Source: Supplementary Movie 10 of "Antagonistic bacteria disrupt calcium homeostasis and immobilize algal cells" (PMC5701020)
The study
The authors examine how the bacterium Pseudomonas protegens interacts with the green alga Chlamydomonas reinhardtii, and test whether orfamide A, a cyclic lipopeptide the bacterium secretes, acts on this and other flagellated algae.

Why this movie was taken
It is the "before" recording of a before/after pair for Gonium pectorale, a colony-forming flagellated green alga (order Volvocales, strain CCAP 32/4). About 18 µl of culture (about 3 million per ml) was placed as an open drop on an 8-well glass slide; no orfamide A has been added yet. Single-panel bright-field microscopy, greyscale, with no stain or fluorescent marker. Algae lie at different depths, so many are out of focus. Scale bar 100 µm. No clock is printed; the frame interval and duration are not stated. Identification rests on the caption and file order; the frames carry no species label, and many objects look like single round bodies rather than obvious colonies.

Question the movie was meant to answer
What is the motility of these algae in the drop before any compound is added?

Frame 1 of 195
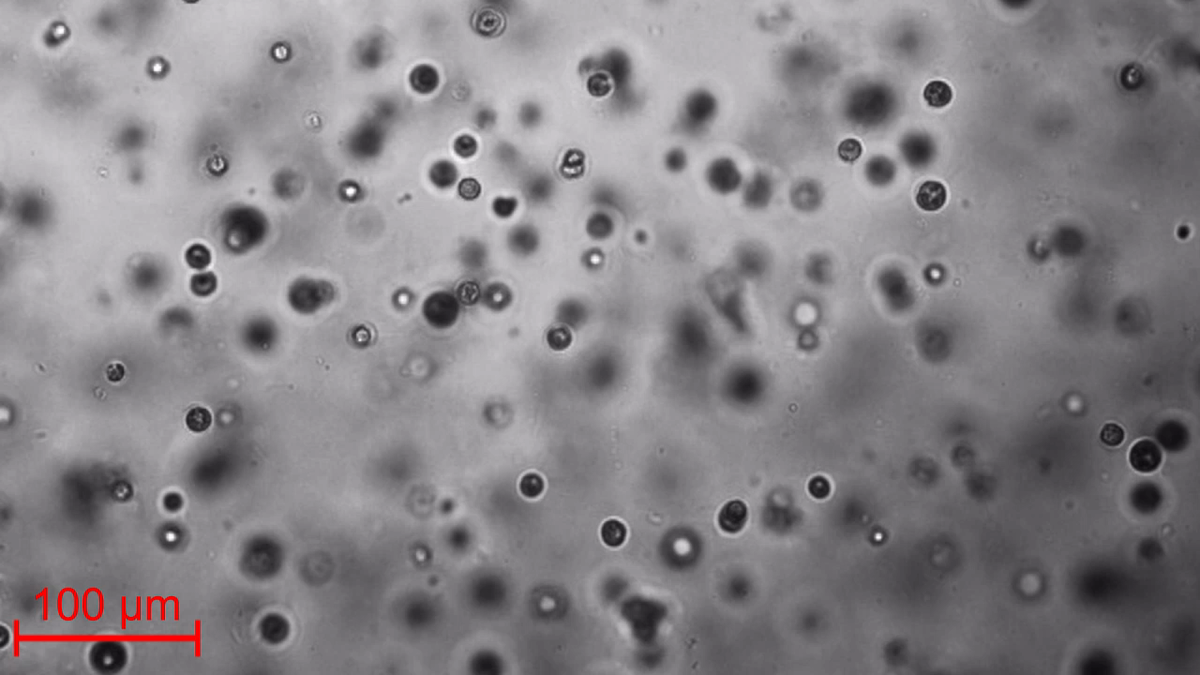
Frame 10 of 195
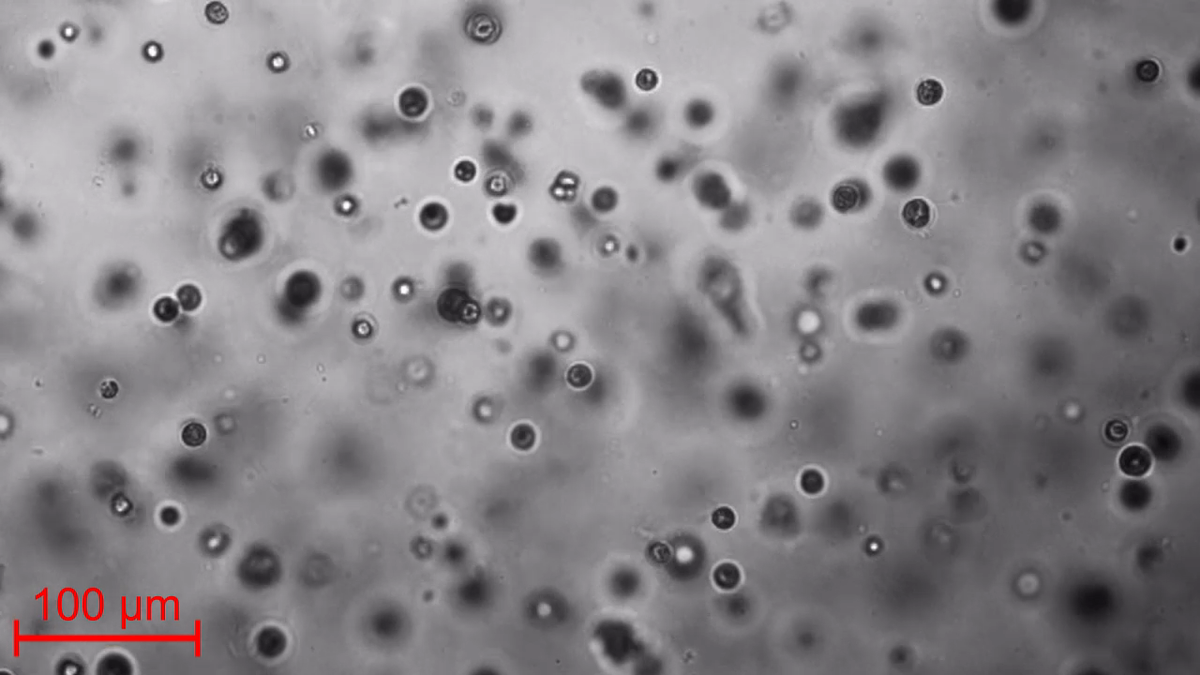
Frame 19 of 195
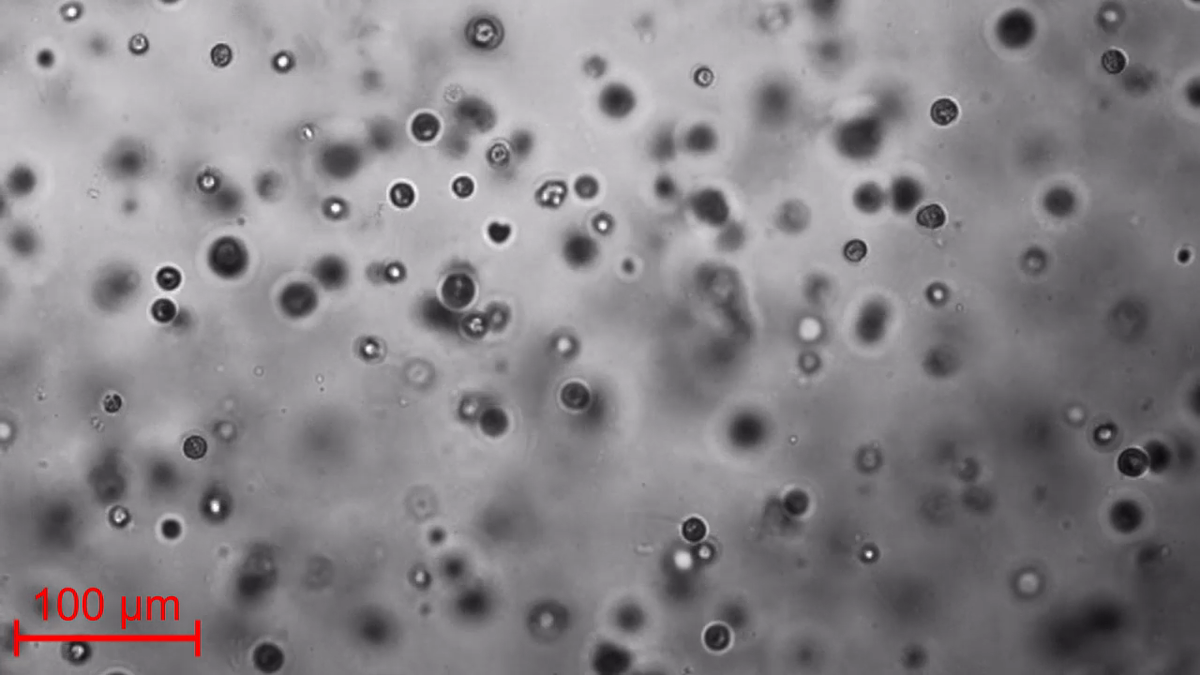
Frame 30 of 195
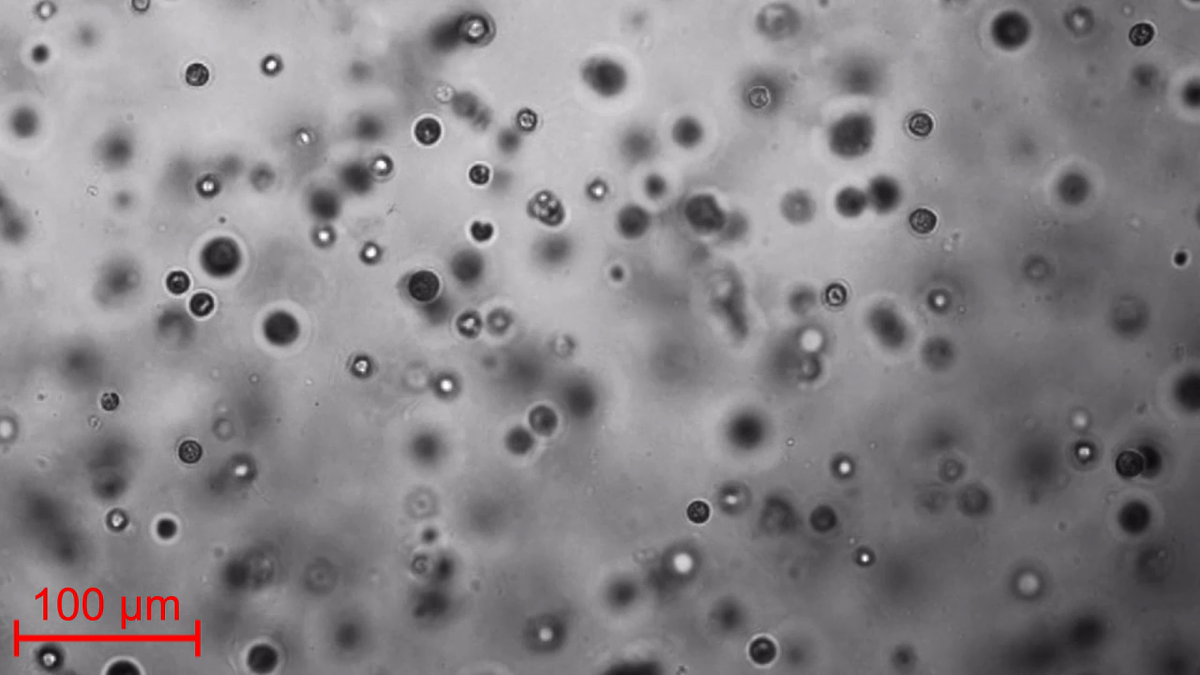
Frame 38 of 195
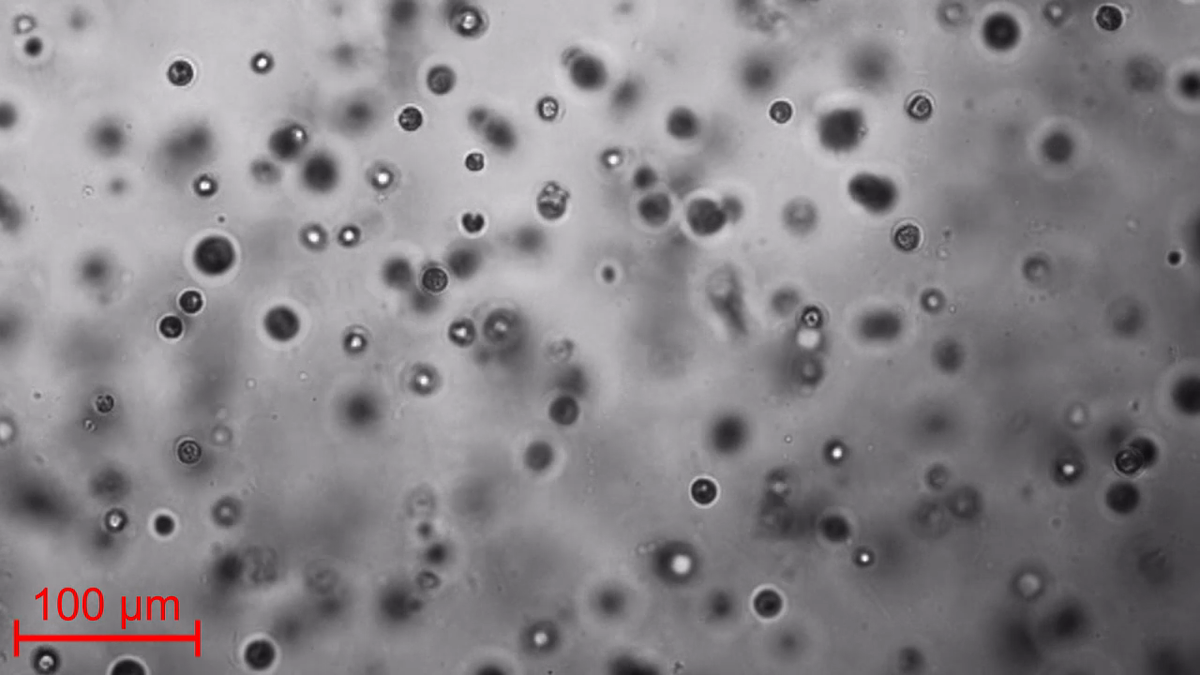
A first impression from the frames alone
Looping and travelling singles may be peripheral and central cells released from broken Gonium colonies. Seen: single-looking bodies use two modes at similar speed (about 1.6 µm per frame), either tight loops typically 17–18 µm across or longer directed runs of 20–50 µm. Established: in Gonium, central cells pull the plate forward while peripheral cells' flagella also drive rotation, so flagellar arrangement differs with position in the colony. Inference: if colonies have dissociated, an isolated peripheral cell with off-centre or parallel strokes should circle and an isolated central cell should run straighter, so position in the lost colony might persist as swimming style. Alternatives are cells with one shortened or inactive flagellum, surface circling, light response, or a mixed culture.

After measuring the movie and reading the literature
Looping algae: real loops, no proven cell types
In the untreated drop about a third of the followed algae swim in small loops, but 18 of 30 loopers also make directed runs and a naturally single-celled alga loops too, so looping is not evidence of where a cell once sat in a colony.

The tests that would decide this idea, filming flagella at high speed and following cells of known colony position, cannot be run on this movie. What can be tested is whether loops are real and whether looping belongs to fixed individuals.

Loops are real. In 91 tracks, 31 contain 46 full turns, median extent 17.9 µm, matching the reader, and bodies can be seen circling. After orfamide stops swimming, the same code finds none in 165 tracks, mostly shared drift. Median speed is about 0.6 µm per frame, not 1.6, although slow bodies are easier to follow. Loop tracks are faster than the rest (0.91 vs 0.59).

Two fixed types are not shown. Straightness has no clear gap. Of 30 loop tracks, 18 also make a directed run of at least 10 µm and 10 one of at least 20 µm; k57 and k12 are examples. Mixing by individuals was the reader's own refuting result, though identity swaps could inflate it. Style is not detectably remembered over 20-35 frames, while a simulated, cleaner two-type population would be. Unicellular Chlamydomonas sp. also loops, in 30 of 179 tracks.

Several measurements point the other way. Straightness has weak memory over 15 frames, and fewer tracks than chance show both styles at that scale (19 vs 23.8). Twelve of 30 loopers have no 10 µm run, and non-loop tracks run more often (52 of 61), partly because loop time is excluded. Loop tracks have larger bodies by a focus-sensitive measure, so cells may differ in stage or kind. The Chlamydomonas sp. loops are twice as wide. Focus change did not support helical projection.

Turning sense is kept: 10 of 12 multi-loop tracks always turn one way, against about six by chance (p=0.011). Unequal flagella would do this, as modelled for Chlamydomonas; a missing flagellum could explain some of the 12. Both are inference.

The source reports only that Gonium lost motility; passages read and Fig. 2 show no Gonium tracks. The nearest paper opened describes intact colonies from straight to strongly helical, with differing central and peripheral beats. What is left as new is small: single-looking bodies in this one drop loop and run. Verdict: loops genuine, probably ordinary, and the colony-position reading unsupported, not strictly excluded for a minority.

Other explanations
1. Position memory (circlers peripheral, runners central): about 5%. For: Gonium has breaststroke central and parallel-beating peripheral cells; 12 of 30 loopers never ran 10 µm. Against: 18 of 30 loopers also run, the card's own refuting result; loops occur in a unicellular species. No body could be traced to a colony.
2. Defective cells (short or missing flagellum), for up to the 12 of 30 without a run: about 15%. For: uni1 cells rotate mainly one way, 44 of 46; stable turning sense. Against: loop tracks are faster, not slower.
3. Surface circling: about 8%. For: handedness within tracks. Against: both signs occur (28 vs 16). Height unknown.
4. Light-driven turning: about 4%, untestable here.
5. Drift or tracker artefact for all loops: about 3%; 0 of 165 in the 'after' film argues against, though small wiggles in slow tracks may be noise.
6. Mixed culture or different growth stages: not excluded and can coexist with the above. Loop tracks have larger bodies (10.3 vs 7.0 µm, p=0.007; focus-dependent edge measure). At least one 8-16-cell cluster is present.

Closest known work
Nearest: PMC7616084 (opened, passages): intact Gonium colonies range from nearly straight to highly curved helices, attributed to uneven peripheral flagella; central and peripheral cells beat differently. Differs: whole colonies, not single bodies.
PMC9683786 (opened, passages): single C. reinhardtii in traps switch between run, tumble and rest and circle with a chiral bias modelled from unequal flagella. Differs: species, confinement.
PMC12053360 (opened): uniflagellate uni1 cells rotate, 44 of 46 counter-clockwise. Differs: mutant, near in-place rotation.
PMC7617974 (abstract only): C. reinhardtii helical swimming.
PMC9008917 (opened, keyword search, no match).
Left as new: only that single-looking bodies in a drop captioned Gonium loop and run. No paper on swimming of separated Gonium cells of known position appeared in my searches.

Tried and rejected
First detector missed most cells and was replaced. Duplicate footage with Movie 8 tested and rejected: different cells. Focus change as a helix test: negative. Persistence at 15-35 frames and in fast cells: above chance only at 15 frames. k52 looked like switching by eye but has no directed run by the numerical rule, so it was dropped as an example; k18 was also dropped, as it has no loop over 10 µm. Pooled body-size histogram discarded: mixes inner bright-spot edges with outlines. C. reinhardtii control failed, 15 tracks. Methanol control movies were not opened.

